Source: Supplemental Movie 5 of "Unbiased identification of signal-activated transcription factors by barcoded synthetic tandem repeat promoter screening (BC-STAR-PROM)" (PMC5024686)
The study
The authors build a pooled library of synthetic promoters to find transcription factors that respond to a signal, and test it with drugs acting on the actin and tubulin cytoskeleton. They also film single cells carrying a reporter for one factor, serum response factor (SRF), whose coactivators are the MRTFs.

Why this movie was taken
It is the control for an MRTF-A + MRTF-B knockdown movie. The cells are 41-3T3, a stable mouse NIH3T3 line with a destabilized luciferase driven by a synthetic promoter of CArG boxes (SRF-binding sites). They were transfected 48 h earlier with non-targeting siRNA, seeded at low density (100,000 cells per 3.5-cm dish) in medium with 20% serum, and filmed from about 1 h after seeding. Single panel: bright field in grey, luciferase bioluminescence (SRF reporter activity) in red. 20X objective, one frame every 15 min, about 78 h. No clock or scale bar is visible in the first and last frames.

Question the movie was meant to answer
In control cells, when and in which cells is the SRF reporter active over the recording, and how does this relate to cell division?

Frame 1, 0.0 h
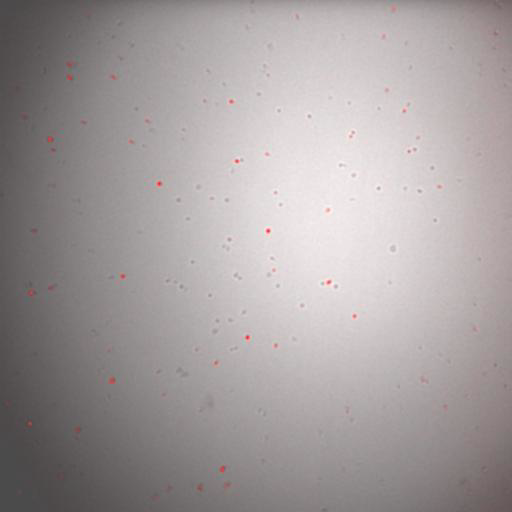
These mouse fibroblasts carry a readout of the circuit linking actin to transcription. In other work, monomeric G-actin binds MRTF-A and MRTF-B and keeps them largely out of the nucleus. Serum and adhesion activate Rho, actin polymerizes, the G-actin pool falls, and freed MRTFs join SRF on CArG boxes, driving genes for actin, adhesion and contractility. Here the CArG promoter drives a destabilized luciferase, so light should follow recent SRF-dependent transcription with a lag for making and degrading the enzyme. Non-targeting siRNA should leave both MRTFs in place, so the movie asks when individual cells use this pathway as they attach, spread and divide.

About an hour after seeding in 20% serum, the cells are still mostly small, round and isolated or in twos and threes, with little visible spreading, so adhesions and stress fibres are probably only starting to form. SRF activity is already uneven: a few cells glow strongly, others faintly, and many show no detectable signal, even when touching a bright neighbour, as in the cluster of three in the close-up. With serum shared by all, this points to cell-to-cell differences, perhaps in attachment, actin state or cell-cycle position. Some light may be luciferase left from before detachment; one frame cannot separate that from a new response.

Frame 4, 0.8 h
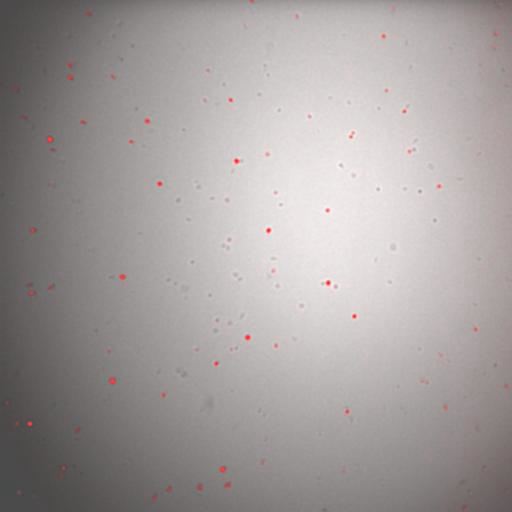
The cells are turning up SRF output as they settle in serum. Over 45 minutes luciferase light climbs stepwise in many cells that already glowed, and several that were faint or dark become clearly detectable, while their positions hardly change and most still look small and compact. This weakens the idea that the early light is mainly carry-over, since a destabilized enzyme without resupply should fade. The timing, nearly two hours after seeding, fits an immediate-early response: serum and first adhesions probably activate Rho, actin polymerizes and MRTFs reach SRF before much spreading is visible. Warming or luciferin uptake could also raise light without new transcription.

The rise is not uniform. Some faint cells barely change, many stay dark, and the dim partner beside a bright cell in the close-up remains dim. Cells therefore probably differ in when or how strongly they respond, though a low-output cell could sit below detection. I see no clear division yet, so this early activation does not appear to require one during the recording.

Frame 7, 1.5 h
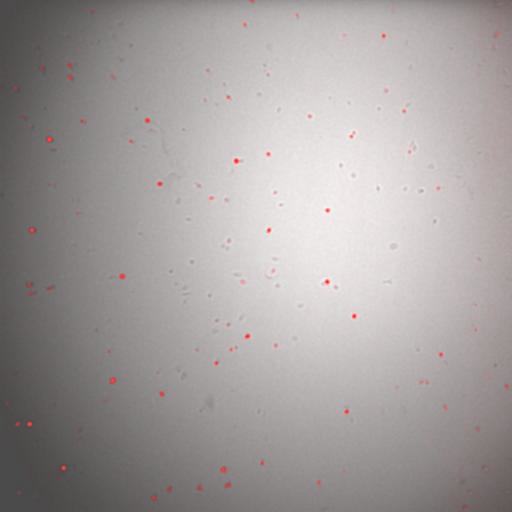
The common rise in SRF output is giving way to cell-by-cell timing, about two and a half hours after seeding. Some weakly glowing cells keep brightening, and several near or below detection at 0.8 h now glow clearly, while others dim progressively, including two isolated cells and one member of a small cluster in the close-up. The strongest cells mostly hold their level. Warming or luciferin uptake should push all cells the same way, so these opposite trends weaken them as the sole explanation. Dimming within 45 minutes fits a short-lived enzyme after a brief pulse of transcription, probably as actin and MRTF localization readjust, though flattening could also dilute the light.

A few cells are starting to attach and spread, losing their round outline and becoming elongated. Some of these have no detectable reporter signal, so early shape change does not by itself guarantee strong SRF output. I see no clear division yet, so these rises and falls are not visibly tied to one.

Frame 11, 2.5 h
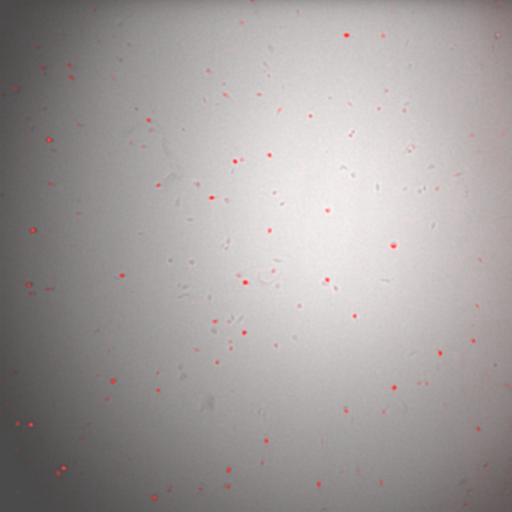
SRF output is passing from one set of cells to another, about three and a half hours after seeding. Several cells that were dark or barely glowing switch on steeply, most within 30 to 45 minutes: a large rounded cell that had no clear signal is now among the brightest, and an isolated cell in the close-up goes from undetectable to strong. Meanwhile, several early responders fade gradually, so the strongest cells are no longer holding their level as they did at 1.5 h. With serum shared by all, such staggered onsets suggest a cell-intrinsic trigger, probably the moment each cell's adhesions and Rho activity deplete G-actin enough to free MRTFs. The decline fits a transient pulse followed by luciferase decay.

More cells have elongated, yet many of these remain dark or faint while compact, rounded cells light up. Strong output may therefore accompany early attachment more than the spread state, though spreading thins the signal. I see no clear division; a second glowing spot beside one bright cell could be a neighbour switching on.

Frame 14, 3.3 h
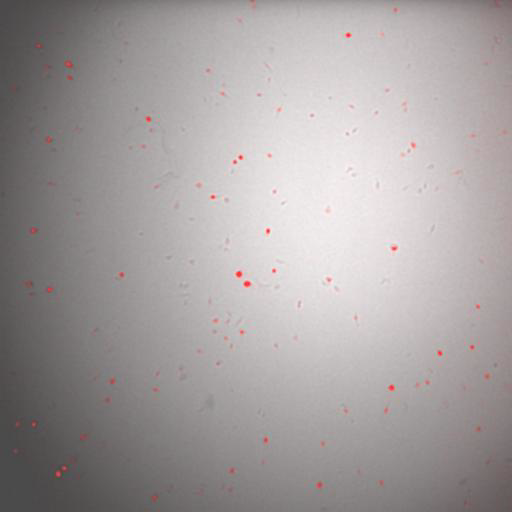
Individual fibroblasts are still running SRF pulses on their own schedules, about four and a half hours after seeding, and neighbours can be in opposite phases. In one touching pair, a faint cell climbs steadily to become the brighter partner while the other dims. Beside a cell that stays bright, another goes from barely glowing to among the strongest within 45 minutes. In both pairs the late responder was already a separate cell at 2.5 h, so these are neighbours switching on, not daughters of a division. Shared serum cannot explain opposite trends at such close range, which points to each cell's own Rho, actin and MRTF state.

Other early responders keep fading over successive frames, as expected once transcription drops and destabilized luciferase decays. Some now look elongated, supporting a link between strong output and early attachment. Actin feedback may end the pulse: SRF targets include actin, and new G-actin could recapture MRTFs. Spreading also thins the light, however. I see no clear division.

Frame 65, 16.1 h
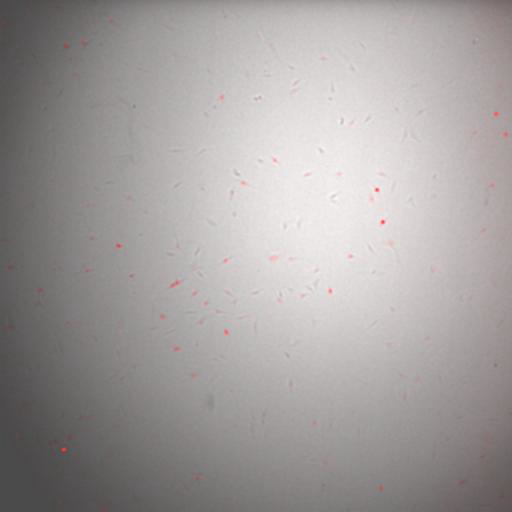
The shared SRF response crests and then runs down over this interval. Summed luciferase light climbs by about a third after 3.3 h to a peak near 4.5 h, stays high until about 9 h, is below half by 11 h and is about a fifth of the peak by 16.1 h, while clearly glowing cells fall from about 70 to under 20. Most fibroblasts are now spread and spindle-shaped. Serum has not been removed, so its presence alone does not sustain output. In serum-stimulated cells in other work, MRTF-A target transcription returned to baseline within 2 h although MRTF-A stayed nuclear for 6–8 h [PMC4963197], so shut-off need not mean that G-actin has recaptured the MRTFs. Staggered onsets probably stretch the population response, and spreading also thins the light.

The fibroblasts also begin to divide. Dark round cells become doublets at 5.3 and 11.8 h, and their daughters separate within about one to one and a half hours. One strongly glowing spread cell appears to round up at 10.3 h and is a doublet by 10.8 h, with both halves glowing at 11.1 h. Division therefore does not require strong SRF output, and a glowing cell can carry luciferase through it.

The circuit remains responsive: two nearby cells brighten sharply between 14.8 and 15.3 h, and another peaks near 14.8 h and then dims. Several new pulses are in compact cells, but one elongated cell also glows strongly, so spreading does not preclude SRF activity.

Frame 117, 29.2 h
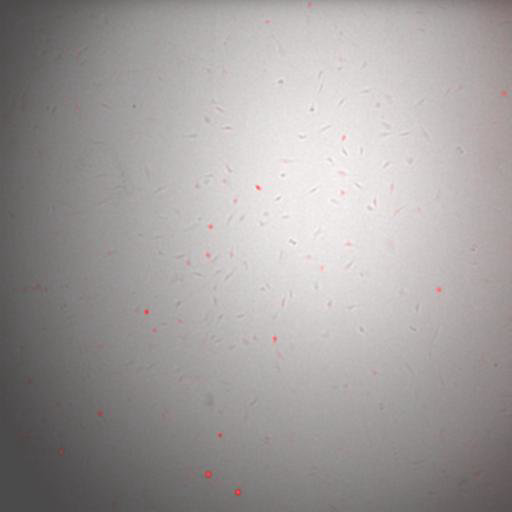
Division and SRF activity become connected in some lineages here, with a lag of hours. A dark round cell splits at 22.4 h; one daughter stays dark for about two hours, starts to glow near 24.7 h, is strong and compact by 25.7 h, then elongates and dims. Another cell splits at 23.1 h, and the daughter I can follow stays small and dark until 27.2 h before becoming strong by 27.7 h. Daughters probably raise SRF output as they rebuild adhesions and F-actin or at a set point early in their cycle; the movie does not separate these.

Mitosis itself still runs without strong luciferase in the cases I can follow. In the close-up, a dark round cell at 26.4 h becomes a doublet by 26.7 h, and its daughters spread and separate by 28.4 h. A second cell rounds at 27.2 h and splits by 27.7 h, and a third is a doublet by 29.2 h. Mitotic rounding alone therefore does not explain the bright compact cells, and there is no burst within about 1.5 to 2.5 h of splitting. Transcription is known to be largely shut down in mitosis.

Division is not the only trigger. One spread cell that has not divided since at least 14.8 h contracts and lights up near 24 h. Another brightens steeply between 26.7 and 27.2 h, while an older responder fades over about 2 h as it elongates. Most cells stay dim.

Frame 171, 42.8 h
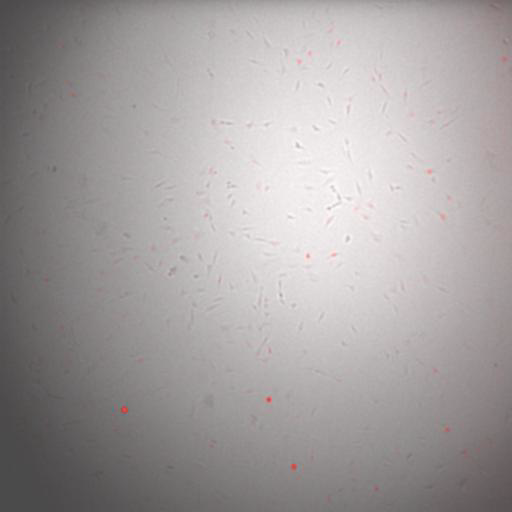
The fibroblasts keep proliferating at low average SRF output, and several pulses again come hours after a division. Two cells that light up close together at about 42.0 to 42.8 h are each a daughter of a separate dark division, at about 38.0 and 39.0 h, so each responds about 3.5 to 4 h after its own split. They are not sisters. A daughter of the cell that was a doublet at 29.2 h elongates, stays dark, then starts to glow near 35.0 h and is bright from about 36 h. Similar delays in unrelated lineages suggest a timed step after division, probably renewed adhesion and F-actin assembly or a position early in the cell cycle.

Mitosis itself remains dim: a dark round cell at 40.0 h is a doublet at 40.3 h with elongating daughters by 40.8 h, and another splits beside a glowing cell by 41.3 h. One compact bright cell looks as if it divides, dimming, broadening and doubling from 39.5 to 40.8 h and leaving two weakly glowing cells by 42.0 h. However, two separate glowing cells had drawn together there between about 35 and 38 h, so these are more likely neighbours that overlapped and then parted.

Other pulses have no visible link to division. One isolated cell turns on around 41.3 h and is strong by 42.0 h. Another bright cell fades over about two hours, whereas one compact cell stays bright throughout, so pulse length varies.

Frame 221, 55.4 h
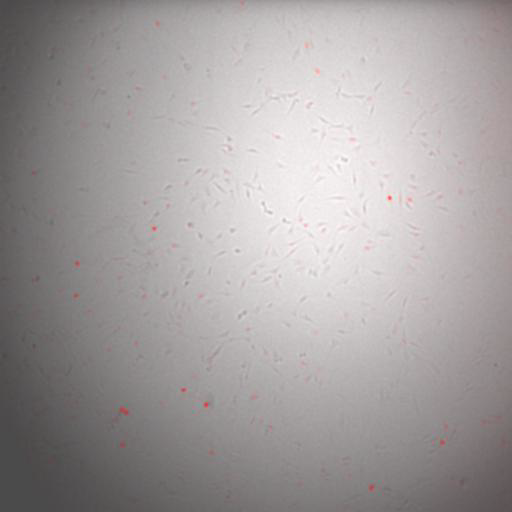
SRF pulses rise again in a few cells soon after 42.8 h, with summed light peaking near 44.5 h, and then continue singly. The two weakly glowing neighbours left at 42.8 h brighten together and stay strong from about 43.5 to 47 h, so adjacent cells can also be in step.

One cell pulses twice without dividing. In the close-up it lights near 49.6 h, dims by 52.8 h and is very bright again by 55.4 h. The second weak glow beside it is an elongated neighbour that moves in at about 52.5 h, so the two are not sisters. The lower bright cell that leaves two dim spots by 53.8 h is also not dividing, because the second spot was already a separate cell by about 51 h. The circuit can therefore re-arm within hours in the same cell, probably as its actin and adhesion state shifts.

Other pulses again follow division after a delay. A dark cell splits at 50.3 h, and a daughter turns compact and glows from about 53.5 h. Another splits at 49.8 h, and the small daughter I can follow stays dark until it starts to glow at 55.4 h. The lags, about 3 and 5.5 h, resemble those before 42.8 h.

A dark doublet at 53.3 h shows that weakly active cells keep dividing. A cell near the double pulser glows strongly at 54.1 h and wanes by 55.4 h. Spread cells are more numerous than at 42.8 h and mostly dim.

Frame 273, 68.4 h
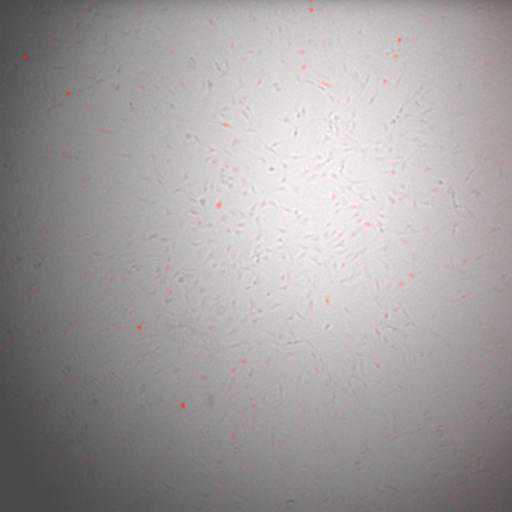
The population is denser, but SRF is still active as scattered single-cell pulses over a low background, slightly commoner near 66 to 67 h. Two divisions in the close-up again run without clear luciferase: a round dark cell at 65.7 h is a doublet by 65.9 h, and another rounds at 66.9 h and has elongating daughters by 67.7 h. Neither shows a prompt post-mitotic burst before crowding obscures the daughters. That fits the lag of several hours seen in earlier lineages, so a later response cannot be excluded.

One cell brightens between 65.2 and 65.9 h, holds for about an hour, then fades to a faint, elongated cell by 68.4 h. This fast rise and slower fall fit brief MRTF–SRF transcription followed by luciferase decay. Another cell that lights by 66.4 h elongates while still glowing, perhaps remaking adhesions and F-actin, whereas one compact cell stays strong throughout. Crowding and long culture in serum therefore have not silenced the pathway; pulse timing probably still depends on each cell's own actin state.

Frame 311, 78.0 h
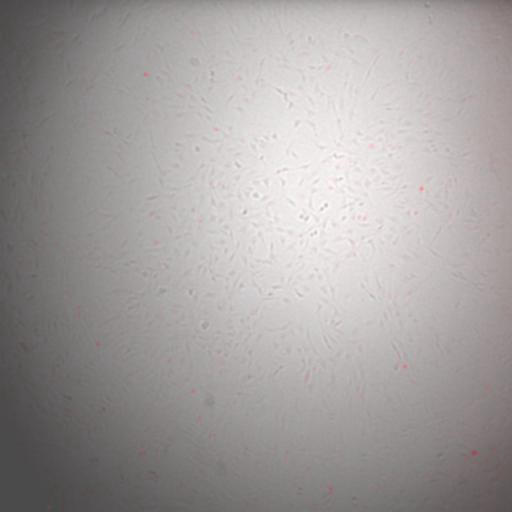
SRF output has thinned to fewer, mostly weaker pulses than at 68.4 h, although the fibroblasts are more crowded and still dividing. Crowding may limit spreading and Rho-driven tension, leaving MRTFs bound to G-actin; the authors also report that induction stops at confluence. Luciferin or serum factors may also be running down. The circuit is not silent: one cell lights by 75.2 h, peaks near 75.5 h and fades over about two hours, while two others brighten near the end.

One cell visibly carries luciferase through division. It is round and glowing at 70.5 h, a doublet with both halves glowing at 70.7 h, and a pair of weakly glowing daughters drawing apart at 71.0 h, which fade within about the next hour. This fits inherited enzyme decaying rather than new transcription at mitosis.

Several other cells divide without clear luciferase. One doublet at 76.0 h has elongating daughters by 76.7 h, and a cell that is round at 76.5 h has split by 76.7 h. A compact glowing cell that dims after 74.7 h is not dividing, because its weak neighbour was already a separate cell before it dimmed; both remain side by side at 78.0 h. Division is therefore compatible with low SRF output, and the strongest shared response remains early attachment in serum.

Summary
In these control fibroblasts, adhesion and serum signalling probably act through Rho and actin to free MRTFs from G-actin. The MRTFs then join SRF on CArG boxes, and destabilized luciferase reports the recent output. At 0 h a few round cells glowed. Cells then switched on at their own times, so summed light peaked near 4.5 h with about 70 clearly glowing cells, was below half by 11 h and about a fifth of the peak by 16.1 h, although serum remained. In the matching MRTF-A + B knockdown movie the peak came at a similar time but was about 4.6-fold lower, with similar cell numbers at the start, which supports MRTF dependence. From 16.1 h most cells were spread and dim, with scattered strong pulses. Divisions were visible from about 5.3 h and continued to the end, filling the field with mostly dim cells; pulses were fewer and weaker by 78.0 h. The pathway thus behaved as a shared early response followed by asynchronous single-cell pulses, some of them hours after division. Actin feedback may end each pulse, but the movie does not test this.

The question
The reporter is active in many cells during attachment (peak near 4.5 h, mostly over by 14 h), then in a minority of mostly compact cells. Its link to division is a delayed and partial one. Most mitoses ran without detectable luciferase, and dark-dividing cells gave no burst within 2 h. Some daughters switched on later: splits at 22.4, 23.1, 38.0, 39.0 and 50.3 h led to a glowing daughter about 2 to 4 h later, and splits at 29.2 and 49.8 h about 5.5 to 6 h later. Of 35 later pulse onsets traced back by eye for 9 h, 19 followed a division by about 2 to 8.5 h (about 12 clearly) and none followed sooner, compared with 3 of 18 randomly chosen dim cells in that window. Division is neither sufficient nor necessary, however: only about one daughter track in eight became clearly bright within 10 h, barely more than other dim cells, and some pulses came in cells with no division in the previous 9 h. Occasionally a glowing cell divided and both daughters glowed (about 10.3–11.1 h and 70.5–71.0 h). Three apparent bright divisions (39.5–42.0, 52.1–52.8, 74.7–76.7 h) were better explained by separate neighbours. Crowding limits tracing after about 60 h.

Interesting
1. Pulse length varies widely. After about 18 h the typical width at half height is 2.5 h (middle half 1.8 to 3.8 h), yet one cell in the first day glowed for about 10 h. Display saturation may flatten the strongest pulses. Long pulses could mean delayed actin feedback, or cells that fail to spread. The variation is clear; the cause is a guess. Imaging MRTF-A localization and F-actin alongside luciferase would test it.

2. Spread cells often contract as they light up, stay compact for hours, then respread and dim without dividing. In at least one, rounding came about an hour before the light, so concentration of light by rounding cannot be the whole explanation. Contractile, Rho-driven tension is a plausible link. I am moderately sure of the association. A constitutive second luciferase, a viability dye and ROCK inhibition would separate cause from concentration.

3. In some lineages a daughter waits a few hours before its SRF pulse, whereas many other daughters never light. This could reflect variable re-adhesion or a gate early in the cell cycle. My confidence in the lag is moderate and in the mechanism low. Nuclear labelling with a cell-cycle reporter, and micropatterns that equalize adhesion, would test it.

